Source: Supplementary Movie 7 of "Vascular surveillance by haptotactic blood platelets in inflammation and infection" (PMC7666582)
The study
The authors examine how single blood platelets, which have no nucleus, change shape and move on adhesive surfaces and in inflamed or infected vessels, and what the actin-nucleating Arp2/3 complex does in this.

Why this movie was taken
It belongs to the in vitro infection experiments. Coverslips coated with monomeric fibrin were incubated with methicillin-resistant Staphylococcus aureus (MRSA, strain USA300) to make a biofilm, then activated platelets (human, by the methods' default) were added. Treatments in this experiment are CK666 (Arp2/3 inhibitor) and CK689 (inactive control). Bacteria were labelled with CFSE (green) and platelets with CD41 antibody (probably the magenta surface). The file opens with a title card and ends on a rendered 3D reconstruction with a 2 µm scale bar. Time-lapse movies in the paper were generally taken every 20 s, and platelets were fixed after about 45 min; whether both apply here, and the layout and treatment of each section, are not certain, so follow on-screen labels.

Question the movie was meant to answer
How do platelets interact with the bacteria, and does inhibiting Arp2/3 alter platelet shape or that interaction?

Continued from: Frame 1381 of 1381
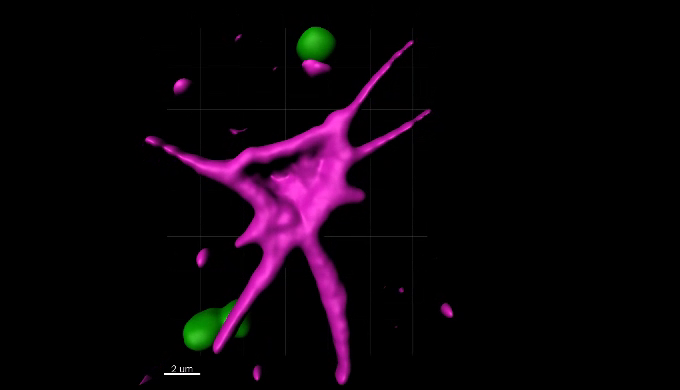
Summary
Platelets on fibrin gather MRSA by reaching with a broad sheet, probably Arp2/3-built, then hauling cocci inward, probably by retrograde actin flow and myosin coupled through αIIbβ3. In the first example, a platelet's sheet touched a stationary cluster at about 05:50. The cluster stayed still for about three minutes, moved about 2 µm toward the body by 14:20 and joined a central mound by 26:20. A migrating neighbour took in a presumed coccus meanwhile. In the second example, two platelets polarised and travelled about 6 and 12 µm, and at least a dozen cocci joined platelet bundles by about 44 minutes, about six of them on one platelet that advanced only 3–4 µm. Later the platelets mostly repacked their cargo, with two more captures. Distant cocci held position, so drift does not explain this.

Under CK666, most platelets were spiky from the start, one scalloped sheet broke into spikes by about five minutes, and two platelets that landed later formed spikes and narrow webs, never a fan. At least four cocci were still pulled in over about 2–7 µm by about 37 minutes, but travel was short and most cocci stayed put. In the fixed reconstructions, the CK689 platelet bore a dorsal bundle at its rear; the CK666 platelet was a starfish with a pair of cocci left at one spike.

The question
The movie answers partly. How platelets interact with bacteria is clear: they contact, pull and bundle cocci, some while migrating (frames 121–439 and 502–703). Arp2/3 inhibition clearly goes with a shape change, from broad sheets to spikes and narrow webs (frames 766–958; reconstructions 1021 versus 1345–1381). Its effect on the interaction is only suggested. CK666 platelets collected fewer cocci, but hauling persisted (frames 766–940). The time-lapse has no section labelled CK689, starting loads and bacterial density differ, and each reconstruction shows one fixed platelet. "Clearance" as stated on the title card is not measured, and bacterial killing is not tested.

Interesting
1. Contact does not ensure collection, and capture can lag. A cluster resisted for three minutes after contact; a pair covered around 21:50 and a coccus against another sheet barely moved for some 20 minutes, then shifted at about 45 minutes. CK666 spikes touched cocci that stayed. Bacterial anchorage may compete with platelet grip. The observation is fairly sure, the cause is not. Test with traction force imaging, MRSA adhesin mutants and αIIbβ3 blockade.

2. The CK689 bundle sits on the dorsal surface, cradled by ridges but open on top. Cocci may ride dorsal actin flow and remain exposed to neutrophils or antibody. Position is fairly sure for this platelet; openness is less so, given axial blur. Test with electron microscopy, antibody access to bacteria before permeabilisation, and live actin imaging.

3. Some loaded platelets lost their sheets and became spiky without a named drug, and one spread again by 49:40. Cargo may trigger reversible contraction. This is tentative, because load and time are confounded. Test by tracking sheet area against bacterial or bead load, with and without blebbistatin.

